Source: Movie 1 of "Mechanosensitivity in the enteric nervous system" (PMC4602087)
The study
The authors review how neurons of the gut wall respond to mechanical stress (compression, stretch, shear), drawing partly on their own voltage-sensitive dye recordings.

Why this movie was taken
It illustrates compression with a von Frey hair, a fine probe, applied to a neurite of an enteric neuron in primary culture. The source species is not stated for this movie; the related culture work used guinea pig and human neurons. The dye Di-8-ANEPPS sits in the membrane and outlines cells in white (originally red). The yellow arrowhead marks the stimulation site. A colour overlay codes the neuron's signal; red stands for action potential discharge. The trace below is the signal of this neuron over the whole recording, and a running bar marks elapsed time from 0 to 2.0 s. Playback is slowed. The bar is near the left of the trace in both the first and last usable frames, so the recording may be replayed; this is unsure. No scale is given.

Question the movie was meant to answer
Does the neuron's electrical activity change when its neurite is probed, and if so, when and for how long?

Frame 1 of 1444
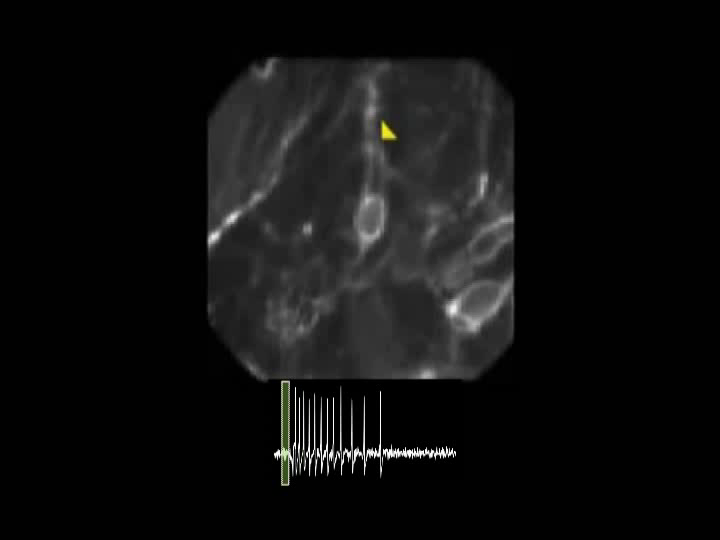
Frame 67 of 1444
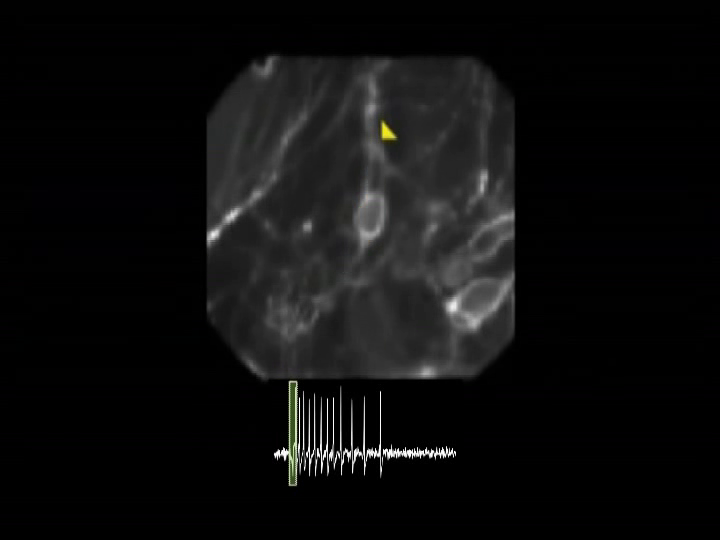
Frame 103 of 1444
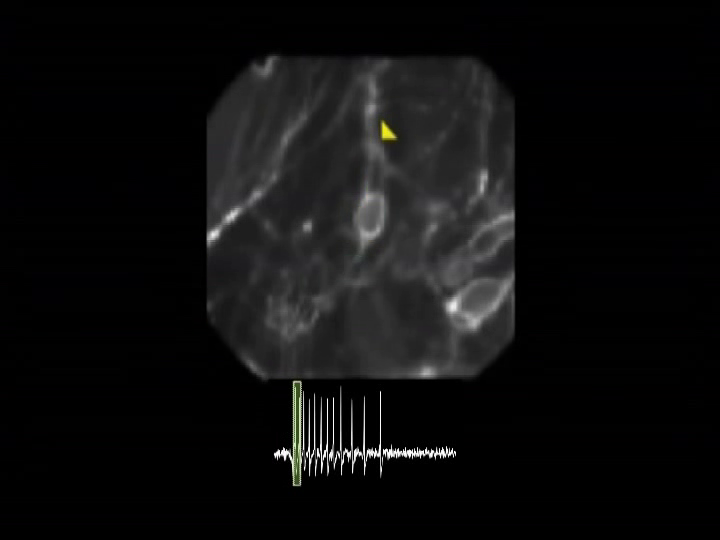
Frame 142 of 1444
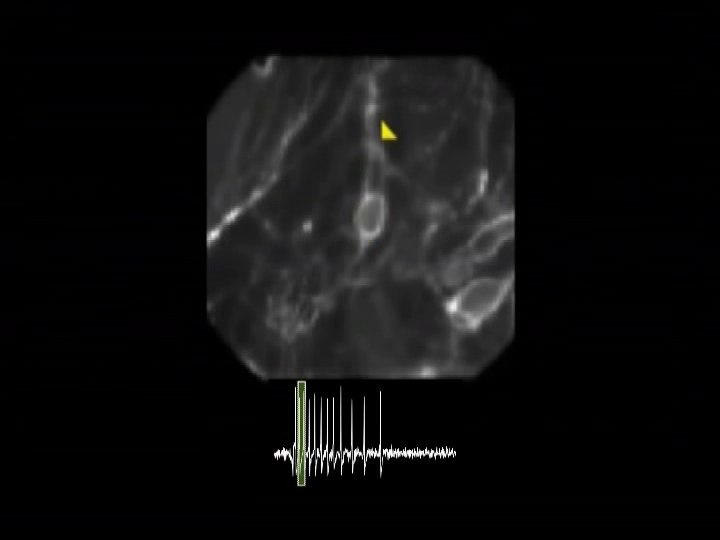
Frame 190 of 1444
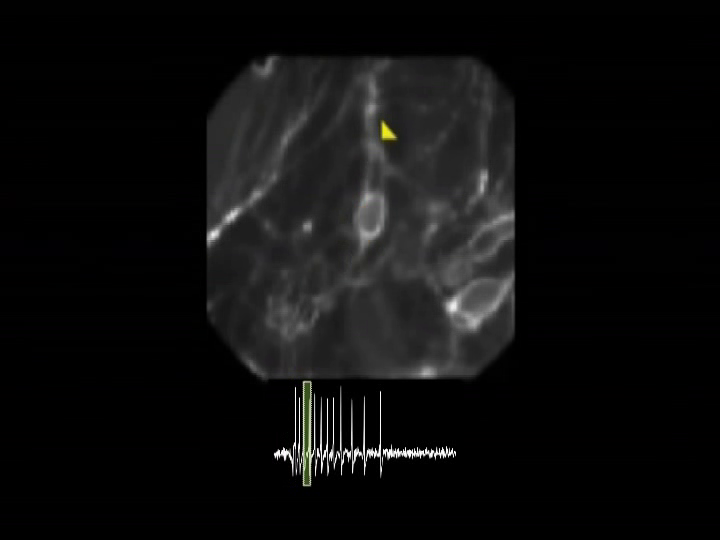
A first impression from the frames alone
A neurite-restricted signal and a dip-then-rise on the trace precede the first spike. Frames: small spots mark the neurite (one is clear at frame 42) while the soma is unmarked, and the notes record them lasting about 20 ms. Over the same time the trace dips below baseline and climbs a short foot into spike 1. No later spike has such sustained spots before it. Inference: this could be the receptor potential of mechanically gated channels in the process, seen optically before the cell spikes, which would be rare direct evidence. Probe movement could produce both the dip and spots that swap edges, and isolated spots also flash later without spikes.

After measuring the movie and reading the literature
Flicker before first spike: likely probe artefact
In one recording of one poked gut neuron, the trace dips and a few pixels on its process light up just before the first impulse; 7 of the 11 lit spots sit where impulses themselves show poorly, so probe disturbance is a likelier cause than an electrical touch signal, but this cannot be proved from the movie.

A gut neuron poked on its process must turn deformation into a local voltage before it fires. The first reader suggested this movie catches that step. The tests that would decide (raw two-band fluorescence, sodium-channel block, a probe beside the cell) cannot be run here, and there is one neuron, one onset and no other movie.

What is seen: between frames 37 and 58, seven of eight sampled frames carry small spots on the process above the soma, and none of eight marks the soma. Such spots occur in 7 of 209 interspike frames and 5 of 196 frames after the burst. No later spike has a comparable run.

The timing needs correcting. The running bar drifts against the trace, so I aligned the twelve overlay flashes with the twelve drawn spikes. The trace sinks first, around frames 12-40, with no spot until the end. It jumps back within about 11 ms to a short foot, and the spots coincide with that jump and foot. The dip, about 30% of spike height, precedes only the first of twelve spikes. The foot resembles shoulders before some later spikes.

Does the pre-spike pattern look like a smaller version of the spike pattern? Partly. Seven of eleven spots lie where spikes show poorly: six on a left-flank site lit in four or five of twelve spikes, one at a site never lit. Four of eleven lie where spikes do show, three of them in all twelve. The mismatch therefore weakens the receptor-potential reading without excluding it, and less so if a second fibre is involved. The initial downward swing also counts against depolarising current alone, and simulated 3-300 Hz filtering of the spike train does not reproduce it.

A brief disturbance as the probe lands would explain a one-time, abrupt, wrong-signed deflection and patchy marks near the probe. This is inference. No movement is measurable, since the picture is a fixed backdrop after frame 37 and its one jump is shared by its border. Simultaneous spots on both flanks require more than a sideways shift.

The review does not mention the feature, and none of its four figures plots it. The sister study says receptor potentials were not revealed, likely because of mechanical artefact and amplitudes below 1.5 mV, and used movement artefacts in raw traces to identify deformation.

I judge the observation partly confirmed and its cause undecided: artefact about 0.60, receptor potential about 0.17. What is new is only the description of one ambiguous onset.

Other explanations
(a) Optical receptor potential in the neurite, in the spike-conducting process or in another fibre of the bundle: about 0.17. For: 7 of 8 frames marked with soma unmarked in 8 of 8; position between probe and soma; coincidence with the upward reversal; 4 of 11 spots at spike-reporting pixels. Against: the other 7 of 11; the negative dip first; the quoted amplitude below 1.5 mV, against a foot of about 9 px on a 66 px spike, several mV if spikes are 70-80 mV (inference). A separate fibre would escape the mismatch argument and cannot be told from one wide process here.

(b) Filter or display artefact: about 0.08. A simulated 3-300 Hz band-pass of the 12-spike train gave no pre-spike dip (causal) or about 3% (zero-phase), against about 30% seen. Filtering could reshape a motion step, and this movie's processing is not stated.

(c) Chance pixel noise alone: about 0.05. Against: 7 of 8 versus 7 of 209, and a six-sample run. It explains isolated spots.

(d) Other, including a real hyperpolarisation then rebound, or a failed distal spikelet: about 0.10. Not tested.

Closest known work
PMC4569744 (Kugler et al. 2015, opened) is nearest: same group, cultured myenteric neurites, same dye and von Frey probing. It states that recordings did not reveal receptor potentials, likely because of mechanical artefact and amplitudes below 1.5 mV, and that deformation was analysed by spotting movement artefacts in original traces. Local TTX showed spikes arise at the neurite. Different or left as new: only the description of this one pre-spike dip and these 11 spots, with an unproven cause. Its figures were read as captions only.
PMC3388088 (opened by keyword): mouse ganglia; movie legend colour-codes spikes and marks dynamic and sustained deformation; the keywords returned no receptor-potential passage.
PMC4630284 (abstract opening only): gastric mechanosensitive neurons.
PMC6224482 (abstract opening only): motion artefacts in cardiac optical mapping.
PMC2270025, PMC1804210, PMC2768021 could not be opened, so electrode work on neurite mechanosensitivity was not checked.

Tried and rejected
Probe movement from the grey image: patches show shifts up to about 0.14 px after frame 37, largest in frames with overlay spots; the 2 px jump between 34 and 37 is shared by the picture border, so it is a video effect. Times from the bar: its offset from the trace drifts from about -4 to +1.5 px; replaced by flash-to-spike alignment. Filter ringing as sole cause of the dip: not supported by simulation. Chance noise as sole cause of the spots: not supported by counts. Build-up before every spike: 7 of 12 spikes have no preceding neurite spot. Neurite spots are somewhat commoner before frame 250 than after the burst (6/42 versus 5/196, p = 0.005, post hoc); this could be voltage or a fading disturbance, and is not explained. The right pixel (379,169), lit in 1 of 8 pre-spike frames and 12 of 12 spike peaks (p = 0.0001), is what a purely spike-locked pixel should do, so it does not by itself refute a smaller potential. A claim that all spots mismatch the spike map was tested and dropped: 4 of 11 match.

